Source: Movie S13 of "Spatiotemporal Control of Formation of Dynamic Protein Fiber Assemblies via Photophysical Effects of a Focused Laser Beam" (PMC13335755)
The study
The authors focus a continuous 1064 nm laser at the air/solution interface of droplets of purified proteins, with no cells, and test whether and how this affects the assembly and motion of microtubule fibres, with or without the motor protein kinesin and its fuel ATP.

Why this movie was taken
It belongs to the pattern-scanning experiment, in the condition with ATP. The droplet holds 20 µM unlabelled porcine tubulin, 150 nM GFP-fused kinesin-1 (K560-GFP), GTP and 3 mM ATP. The laser is scanned at the top of the droplet along two parallel lines, each 25 µm long and 25 µm apart. Green is kinesin-GFP fluorescence; tubulin itself is not labelled. Single confocal fluorescence panel. The printed clock appears to be min:s, 01:03 to 06:00 in the usable frames. Irradiation starts at 0 s; the legend says it stops at 300 s, the methods say 210 s of scanning. No scale bar is visible in the frames supplied.

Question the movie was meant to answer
Where does the kinesin-GFP signal appear over time relative to the scanned pattern, and does its arrangement change when ATP is present?

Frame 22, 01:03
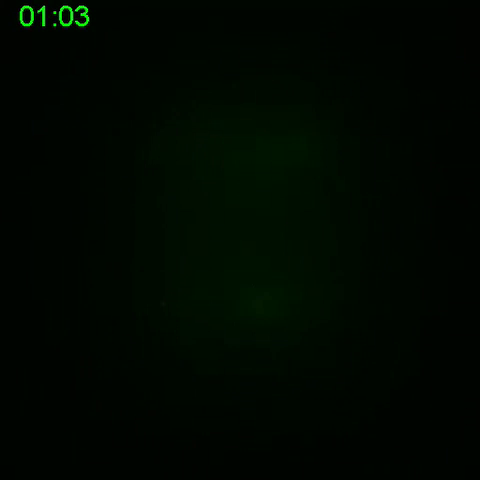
This is a cell-free system of two proteins. Tubulin dimers carrying GTP can join end to end and side by side into polar microtubules, a process favoured by warmth and high local concentration. K560-GFP is a truncated kinesin-1 whose paired motor heads bind microtubules and, in other work, step toward the plus end by hydrolysing ATP, letting go after short runs. The experiment asks whether a laser scanned along two lines at the droplet surface can gather or assemble these proteins there, and whether ATP-fuelled motors then rearrange what forms. Light at 1064 nm could act by heating water, driving flow or optically trapping protein; this movie alone cannot separate these. Tubulin is unlabelled, but the paper's transmitted-light movie S12, whose clock and moving specks match this run, shows fibres directly.

Kinesin signal is absent before irradiation and appears by 00:05, within about five seconds of the laser starting. By 01:03 it is still weak: a haze holding two slightly stronger regions at the two scanned lines. S12 shows short, criss-crossing fibres on both lines only from about 00:49. Kinesin therefore starts gathering before fibres can be seen, so the laser or its flow may concentrate protein first, although the earliest filaments could be too small to detect. The kinesin image resolves no fibres and no motor movement.

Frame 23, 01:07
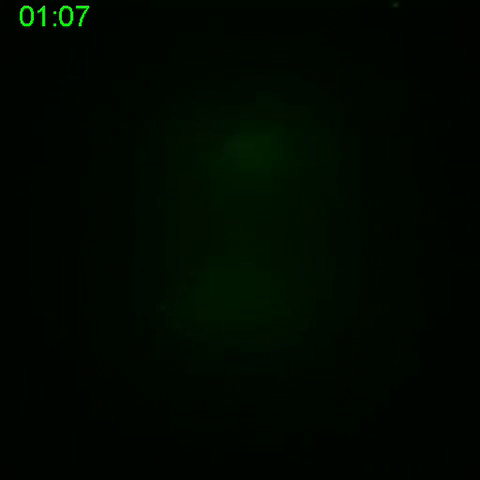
Kinesin keeps gathering slowly at both lines, with no fibres resolved. Over these four seconds the signal around the upper line rises by about 14% and around the lower by about 9%, although the values are so low that noise and compression matter. The upper patch becomes more compact while the lower one loses its bright centre, but that exchange lies in where each patch peaks, not in how much kinesin it holds.

The persistence of two regions supports their match to the two scanned lines. A free protein the size of K560-GFP would probably diffuse roughly 20 µm in four seconds, comparable to the gap between the lines. Keeping two separate patches therefore suggests that kinesin is being retained, perhaps on the short fibres that movie S12 shows along both lines at this time, or continually resupplied by the laser or by flow.

The brightest part of each patch shifts slightly to the same side. Drift, flow or the changing scan position could explain this as readily as motor activity, so it is not evidence of ATP-driven rearrangement.

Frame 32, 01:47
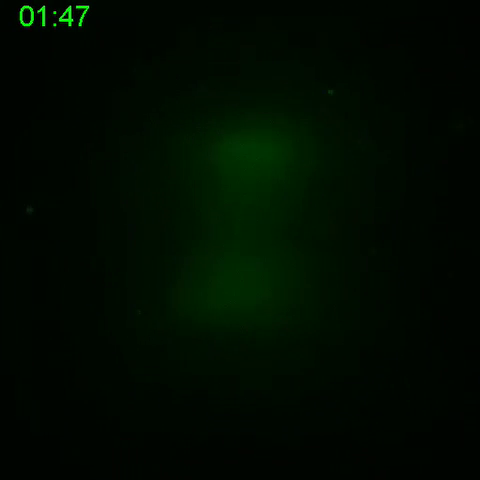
Kinesin is now clearly accumulating: both lines brighten at a steady pace, by roughly 70% over these 40 seconds, and the haze that has filled the gap between them since 01:03 rises with them. Warming generally dims GFP, so the rise probably means more protein in the focal plane, free or bound to newly formed microtubules. No fibres are resolved here, but movie S12 shows the short fibres on each line thickening into a broad, dense strip over the same interval, so microtubule assembly and kinesin gathering proceed together.

Within each patch, the brightest point jumps from side to side instead of travelling steadily. This back-and-forth best fits brief local enrichment that follows the moving laser focus, strengthening the match to two scanned lines and further weakening motor transport as the cause of the earlier shift.

In the last several seconds, two specks outside the pattern approach it from different sides, at roughly 1 µm/s or a little more if the lines lie 25 µm apart. Laser-driven inflow could be delivering protein, although another faint speck drifts slowly outward. Nothing yet demonstrates ATP-driven rearrangement.

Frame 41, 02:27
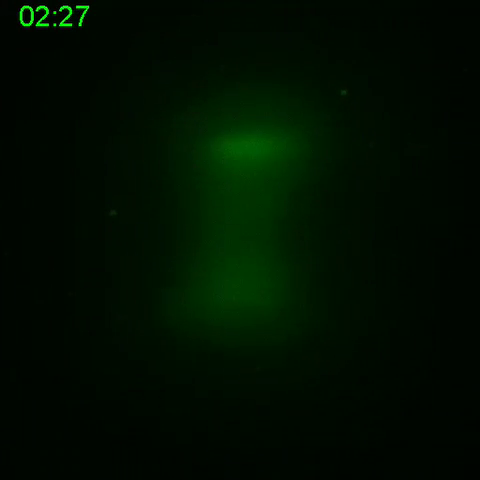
Kinesin accumulation continues without a lag and sharpens along one scanned line. The total signal at both lines climbs steadily through the interval; a single dimmer peak at 01:52 is only part of the scan-to-scan flicker. What changes is shape: the upper region narrows from a soft patch into a band along the scan direction, its peak rising about 1.7-fold while the haze in the gap rises only about 1.4-fold. Kinesin binding to fibres along that line, or tighter capture by the laser, could sharpen it; better focus could look similar. The lower region gains less and stays diffuse, while its side lobes still alternate as expected from a moving focus.

Movie S12 shows more organisation than the kinesin reveals. By 02:14 fibres fan out from both lines and lean together toward one side of the gap, and a thick bundle has formed at the lower line. Kinesin does not yet mark that bundle, so fibre density alone does not set kinesin brightness.

The earlier inflow idea weakens: one speck moves inward until about 02:00 and then stalls, while the other reverses into slow outward drift, even as kinesin rises. The network may be impeding flow, but the specks could also lie at another depth.

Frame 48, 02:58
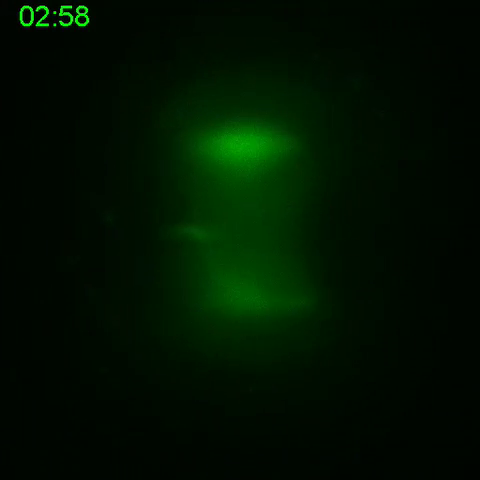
Kinesin keeps accumulating on both scan lines, faster than before, and the first fibre-like structure appears between them. The upper band brightens and thickens throughout. The lower region, still diffuse at first, sharpens along its line by 02:45. Its peak and lateral extent fluctuate from frame to frame, as under a moving laser, on top of a steady rise.

From 02:45, a faint streak appears at the flank of the bridge and strengthens almost in place, reaching roughly 7 µm if the lines are 25 µm apart. Movie S12 identifies it as part of a microtubule bundle: a thick bundle already rises from the lower line into the gap, and from about 02:36 to 02:45 a thinner strand turns outward from its upper end, where the streak lies. The fans of fibres from the two lines converge near that bend. The streak is therefore probably this new outward limb binding K560-GFP, while the older bundle below it is still poorly marked. 

The streak moves little, so ATP-driven sliding is not shown. Individual motors could still be stepping and exchanging unseen, while their collective enrichment persists.

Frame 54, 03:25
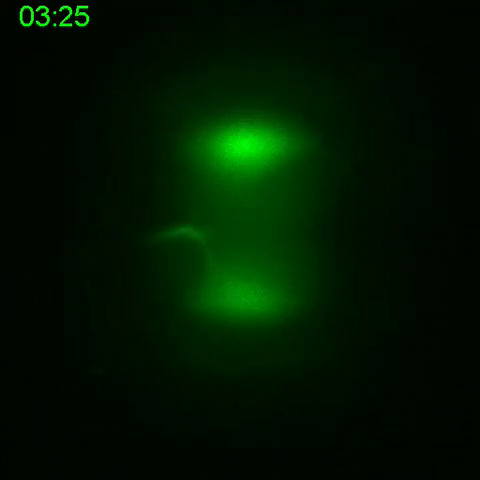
Kinesin keeps building up on both scan lines, most strongly in the upper core, while the streak between them proves to be part of a longer, curved fibre. From about 03:07 a thin strand becomes clear at its inner end and bends toward the lower region. Movie S12 shows a thick bundle along this path since about 02:14, so here kinesin is newly marking an existing bundle and the inner limb is not growing out. The outer tip extends by about 3 µm, if the lines are 25 µm apart, and S12 shows the outer limb lengthening too, so kinesin decoration alone does not explain that advance.

The outward extension, roughly 0.1 µm/s, is somewhat fast for typical microtubule growth, so sliding, flow or a change of depth may contribute. Single microtubules are stiff over millimetres, so such a tight bend suggests pushing, pulling or anchoring. In other work, kinesin-1 joined into clusters bends and buckles microtubule bundles by sliding antiparallel filaments [PMC9730755], but nothing here shows that K560-GFP is clustered. Growth against an obstacle, or flow, could also supply the force, so this is a hint of rearrangement, not proof.

Side extensions of the upper region still switch sides, suggesting that scanning continues.

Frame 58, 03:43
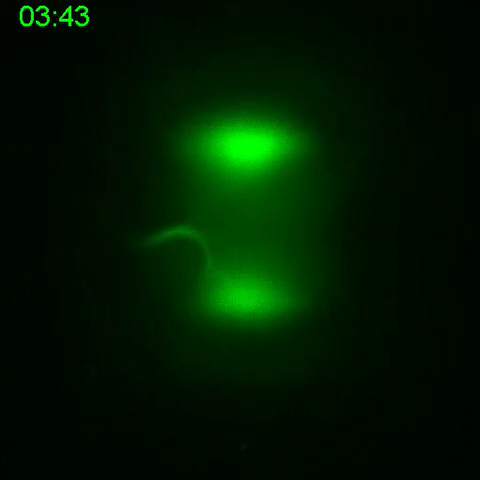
The two scanned lines keep gathering kinesin, and the curved fibre gains more, as expected if the bundle adds microtubules that K560-GFP can bind. The upper core brightens until its centre looks saturated, hiding any further gain there; the lower region rises less evenly. Both still extend alternately to either side after 03:30, so scanning probably continues past the 210 s given in the methods, closer to the legend's 300 s.

The fibre's inner limb fills in and now reads as one smooth arc running to the lower region's edge. Its outer tip reaches roughly 2 µm farther out, about the earlier rate, while the arch stays nearly in place. Growth, added kinesin or better focus could explain this.

A free, elastic bundle should straighten, so the persistent bend suggests that the lower network anchors one end or that force continues. Motors could supply that force, but no sliding is visible, so ATP-driven rearrangement remains undemonstrated.

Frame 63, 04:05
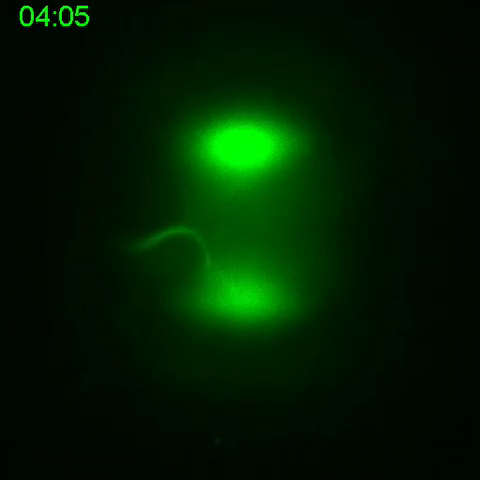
Both scanned lines keep gathering kinesin, in step: the signal around each rises by about 16% over these 22 seconds. The upper saturated core widens and rounds, probably because more K560-GFP enters a denser microtubule network or is captured by the laser, although saturation hides how much accumulates. The lower peak brightens and dims from frame to frame, but its regional total climbs throughout. Enrichment still shifts from side to side, so scanning probably continues.

The curved fibre's outer tip advances about 2 µm in 22 seconds, if the lines are 25 µm apart, keeping the earlier rate while its bend barely moves. Movie S12 now resolves the outer limb as at least two strands that diverge from the bend, so this is a loose bundle and not a single filament. Tip growth could explain the advance, but so could strands sliding along the curved path, pushed from the lower network. Without marks along the fibre, motor-driven sliding cannot be distinguished.

A distant speck drifts toward the fibre's side at roughly 0.2 µm/s. If it lies at the fibre's depth, the bend's stability suggests anchoring against flow.

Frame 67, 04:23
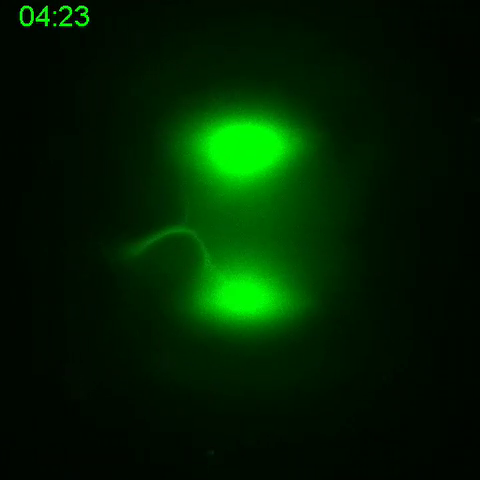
Both scanned lines gather kinesin, and the lower one now gains faster: its signal rises by about 27% in 18 seconds against about 17% at the upper line, ending in a small saturated centre. K560-GFP is probably filling a denser microtubule network or being held more strongly by the laser, though the moving focus may exaggerate the last step. The upper saturated core spreads about twice as far toward the other line (roughly 1.5 µm) as away from it. Tubulin and motors in the enriched bridge could feed that side, but saturation hides any internal rearrangement.

The curved fibre's inner end becomes visible closer to the lower network, where it looks slightly frayed, supporting attachment there. Its outer tip advances only about 1 µm and blurs, perhaps as its strands separate or tilt out of focus. From 04:09, a faint strand rises from its bend toward the upper line. Movie S12 shows the fan of fibres from the upper line converging on this same point, so the strand is probably a real microtubule bundle marked by kinesin and may help hold the bend. No directed sliding shows ATP-driven motion.

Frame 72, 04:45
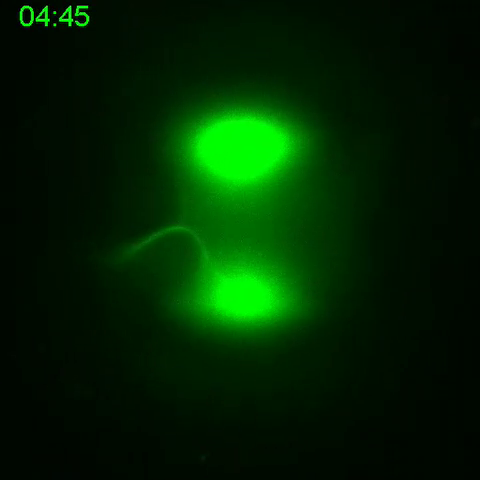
The two scanned lines keep gathering kinesin. The upper saturated core widens to about 13 µm, if the lines are 25 µm apart, and now spreads about equally toward and away from the other line. The lower network dips slightly until 04:31, then recovers to a larger saturated core by 04:40, which persists at 04:45. K560-GFP probably continues to be captured there, although a brighter core also saturates a wider area. Enrichment still alternates from side to side, consistent with continued scanning.

The curved fibre's visible outer end extends another 2–3 µm, while its bend and inner limb barely move. A distant speck drifts in a similar direction but more slowly, so flow alone explains the advance poorly if both lie at one depth. Growth, kinesin decoration or sliding along the curve remain possible; ATP-driven sliding is not demonstrated.

The thin strand above the bend persists at about the same contrast to 04:45, drifting by less than a micrometre. With the upper fan of fibres meeting the bend there in movie S12, it remains a plausible second anchor: the fibre appears to sit where bundles from both lines join.

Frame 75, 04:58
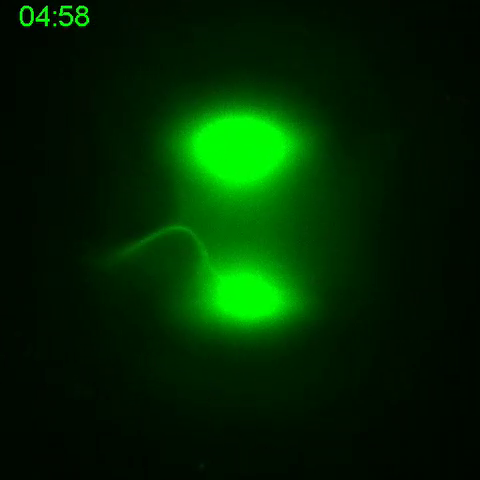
Both scanned lines still gather kinesin, now more clearly at the lower one. Its saturated core widens, mostly on the side away from the fibre and toward the other line, as K560-GFP probably fills a denser microtubule network. The upper core bulges toward the lower line at 04:54, then partly retreats, so only its small net gain counts. Scanning appears to continue.

The curved fibre's inner limb now runs unbroken into the lower core, the best evidence yet that this network holds one end, although they could simply overlap in projection. Its outer end extends about 2 µm, if the lines are 25 µm apart, while the bend stays put. A brighter kink appears on the inner limb by 04:49 and softens by 04:58. It could be a filament junction or local buckling, but it is too faint to track as a mark of sliding.

A distant speck beyond the lower line drifts outward at roughly 0.1 µm/s, so weak flow persists. Flow pulling on an anchored fibre should straighten it, which is not seen. Growth or sliding along the curve remains likelier, and ATP-driven motion is still unproven.

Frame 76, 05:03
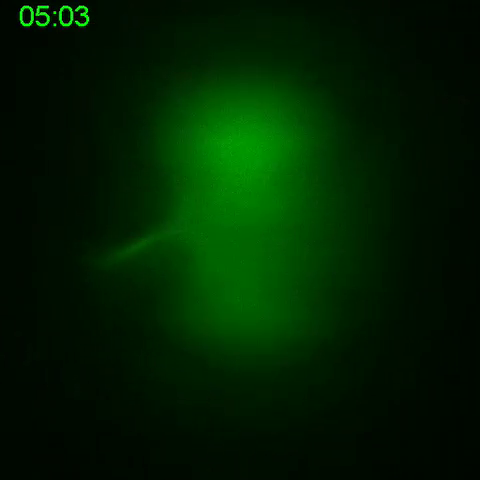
The two scanned lines abruptly lose their concentrated kinesin, just as the legend's 300 s laser shut-off falls due. Both saturated cores collapse within five seconds into one broad haze that reaches slightly beyond their old halos and stays stronger at the upper line. Free K560-GFP could diffuse that far in this time, so much of it was probably held there by the laser and not firmly bound.

The microtubule network does not collapse with it. In movie S12 at the same clock time, the fans of fibres along both lines remain and look sharper than before. Kinesin and fibres therefore part company: the cores were largely laser-held kinesin within a network that outlasts irradiation. Because the fibres stay in view, a focus shift is a poor explanation for the loss, although heating or the curved interface relaxing may have altered depth somewhat.

The fibre's outer limb stays in place and sharp. Its inner limb can no longer be made out here, but S12 still shows that arc, so it has probably lost kinesin or is masked by haze, and has not detached or disassembled. The loss follows the laser's timing, so it does not show ATP-driven rearrangement.

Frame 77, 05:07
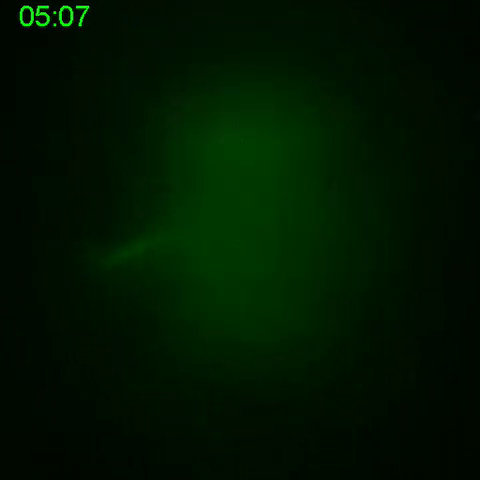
Kinesin keeps dispersing after the presumed shut-off. In four seconds the haze loses more than half its brightness and the upper line's excess nearly vanishes, so the two-line pattern is almost erased. Free K560-GFP could diffuse across the gap between the lines in this time. Because the surroundings do not brighten noticeably, much of it probably leaves into the depth of the droplet. This supports active retention by the laser. Cooling should brighten GFP, so it cannot explain the fading.

The fibre's outer limb stays in place but dims and blurs in kinesin. Movie S12 still shows the whole curved bundle and both fans of fibres at this moment, so the dimming most likely reports kinesin releasing as its free concentration falls, which fits the short binding of motors cycling ATP, and not shrinking filaments. The inner limb stays dark to kinesin although S12 shows it present, consistent with a bundle that has lost its motors. S12 blurs somewhat at the outer edge of the lower network, so a small change of depth may add to the fading. No sliding is visible.

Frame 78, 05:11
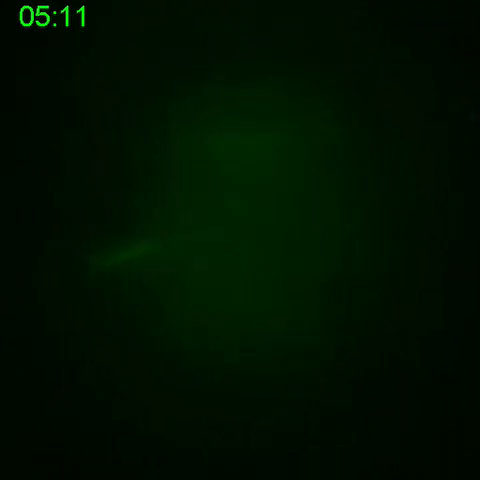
Kinesin keeps spreading away from the scanned region, but more slowly: the haze loses somewhat less than half its brightness in these four seconds, a smaller drop than in the previous four. That slowing is what free K560-GFP would show as diffusion flattens its own gradient, with no laser left to hold it. A very faint band lingers along the upper line, so the pattern is not quite erased. It may be kinesin on the fibres that movie S12 still shows there, though it is near the compression limit.

The fibre's outer limb outlasts most of the haze, as expected if some kinesin remains bound to it. It dims, and its inner end becomes invisible over about 4 µm, if the lines are 25 µm apart. S12 shows the bundle itself still continuous around the bend, so this end is losing its kinesin label and is not a microtubule tip shrinking. The visible segment looks straight because only the outer limb remains marked; S12 gives no sign that it has been freed at its inner end. No motor-driven sliding is visible.

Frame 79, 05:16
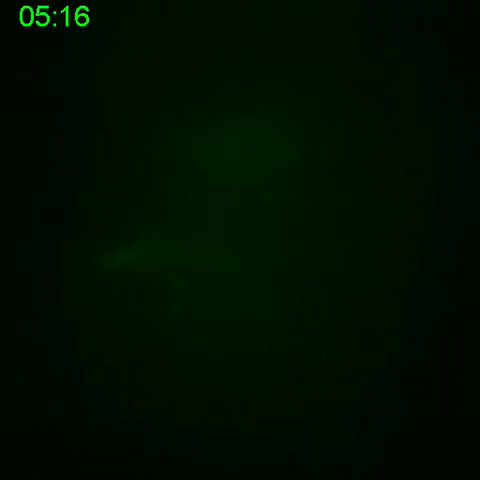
Kinesin keeps draining from the scanned region, and the fibre's label fades with it. The haze loses roughly a third of its brightness in five seconds, a smaller fraction than before, as expected for free K560-GFP diffusing down a flattening gradient. The band along the upper line softens into a faint, broad excess, so any kinesin retained on fibres there is a small remainder.

The remaining marked limb stays in place but becomes blurred and patchy, with the inner part fading most and the brightest stretch now nearer the outer end. Movie S12 shows the outer limb as a strong, continuous strand at 05:16, still joined to the bend. The fading therefore comes mainly from kinesin leaving, with blur and compression hiding what remains, and does not show microtubules shrinking or the bundle loosening. Why the outer end keeps its motors longest is open; more filaments there, or slower release, are guesses. The outer end does not advance, giving no sign of ATP-driven sliding.

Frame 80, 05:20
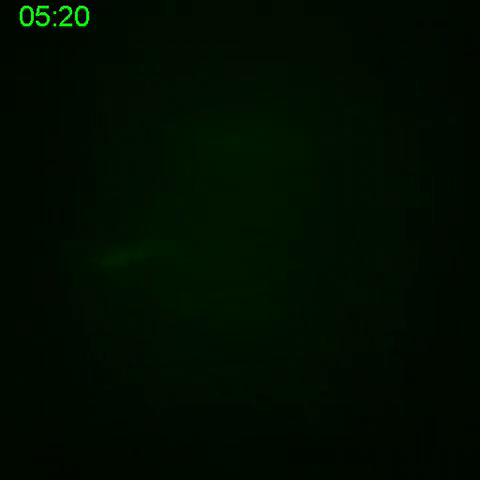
Kinesin keeps leaving the scanned region, but the loss is now slow: the haze dims by perhaps a fifth in four seconds, fitting free K560-GFP diffusing down an ever flatter gradient. A faint excess still sits at the upper line. It is too blocky to tell bound motors from leftover haze.

The fibre's outer limb persists and stands out from the haze at least as well as before. Its inner part is visible again, reaching about 3 µm farther inward if the lines are 25 µm apart, so part of the fading at 05:16 was blur or compression. A microtubule bundle outlives the haze and still holds some kinesin, and movie S12 shows it still joined to the bend and to the fans of fibres from both lines.

The limb may be lying slightly flatter, more nearly parallel to the scan lines, though its blurred outline leaves the angle uncertain. With the inner arc intact in S12, release at that end is unlikely; relaxation of stress as the laser's heat and flow disappear is a likelier guess. The outer end stays put, so there is no sign of motor-driven sliding.

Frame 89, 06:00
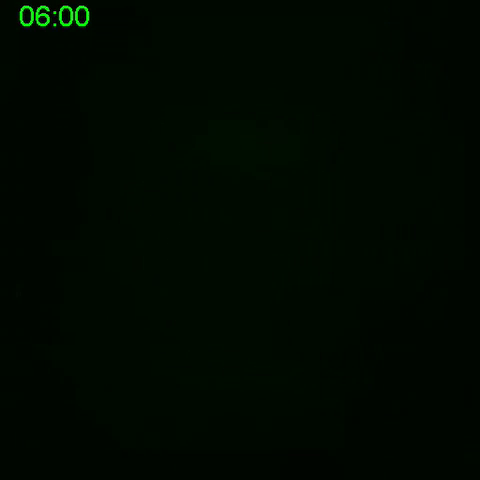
Kinesin keeps dispersing, now very slowly: the haze roughly halves over 40 seconds, a long tail expected of free K560-GFP diffusing away once no laser gathers it. The kinesin-marked fibre rotates until it lies nearly parallel to the scan lines by 05:29, is barely visible at 05:34 and is lost by 05:42. The bundle itself is not lost. Movie S12 shows the outer limb as a straight, flat rod in the same place through 06:00, confirming the rotation and showing that what disappears is kinesin, falling below detection.

The wider network persists as well. In S12, fibres still radiate from both lines a minute after shut-off, and the field of visible fibre texture has spread well beyond its extent at 04:58, probably through continued growth or outward relaxation, though a change of focus may reveal more of it. Without the laser, this large network holds too little kinesin to be seen.

A faint patch remains at the upper line, standing out as the haze thins. Fibres are available there to hold it, or protein aggregated at the interface could, but it is barely above background.

Overall, concentrated kinesin depended on irradiation, whereas the microtubules did not vanish with it; motor-driven rearrangement remains unproven.

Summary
In this cell-free mix, tubulin can assemble into microtubules that K560-GFP binds and, with ATP, can walk along. Only kinesin is visible here, but the paper's transmitted-light movie S12 matches this run and shows the fibres. Kinesin appeared within about five seconds of the laser starting, before fibres could be seen on the two scanned lines (about 00:49). It then gathered without a lag and increasingly fast, giving saturated cores by 03:43 at the upper line and 04:23 at the lower. Enrichment swung from side to side, probably following the laser.

From 02:45 kinesin marked a curved bundle between the lines. S12 shows that its inner part already existed by 02:14 and that fans of fibres from both lines converge at its bend. Its outer end extended at roughly 0.1 µm/s while the bend stayed put.

By 05:03, near the legend's shut-off, both cores had collapsed into a thinning haze, while the fibres stayed. Much kinesin was therefore probably held by the laser. Kinesin on the bundle faded by about 05:38, yet the bundle and a wide network remained in S12 at 06:00.

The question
Largely for where, partly for ATP. Kinesin collects along two regions at the scanned lines, with a weaker haze between them and a curved fibre reaching beyond their side (02:58, 04:23). The pattern is nearly erased soon after the presumed shut-off (05:03, 05:07), so its dependence on irradiation is the clearest result.

The arrangement does change: the cores grow and round up, and the fibre bends and extends. In movies S10 and S11, the same scan in what is probably the no-ATP condition (their labels are not available here), fibres brush outward from both lines without converging on a bent bundle, and kinesin fades and merges into one column from about 02:05 to 03:07 while its pattern is still being irradiated. The contrast fits an ATP effect but is one run each. No sliding was tracked. In other work, bundle bending comes from kinesin-1 clusters that bind two microtubules at once [PMC9730755]; clustering is not shown here.

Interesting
1. Kinesin and microtubules separate at shut-off. The cores collapse within five seconds, the bundle's kinesin lasts about 30 seconds more, and the fibres persist for at least a minute. Kinesin in the cores may be mostly laser-held or weakly bound. Moderate to high confidence that the fibres outlast it. Bleach the cores during irradiation to measure exchange, and record image stacks through shut-off.

2. The fibre keeps a tight bend while its outer end extends. It sits where fibre fans from both lines meet, so it may be anchored there and pushed out by growth or motors. Moderate confidence in the junction, low in the force. Bleach marks would separate sliding from tip growth; repeat without ATP or with a non-hydrolysable analogue.

3. Kinesin concentrates near the middle of each line: at 04:23 the saturated core spans about 11 µm of the 25 µm upper line and 6–7 µm of the lower, whereas fibres spread far wider in S12. This could reflect the laser's heat or trapping profile, or motor-driven contraction. Low confidence, because saturation distorts shape. Compare unsaturated profiles with and without ATP, alongside a temperature map.

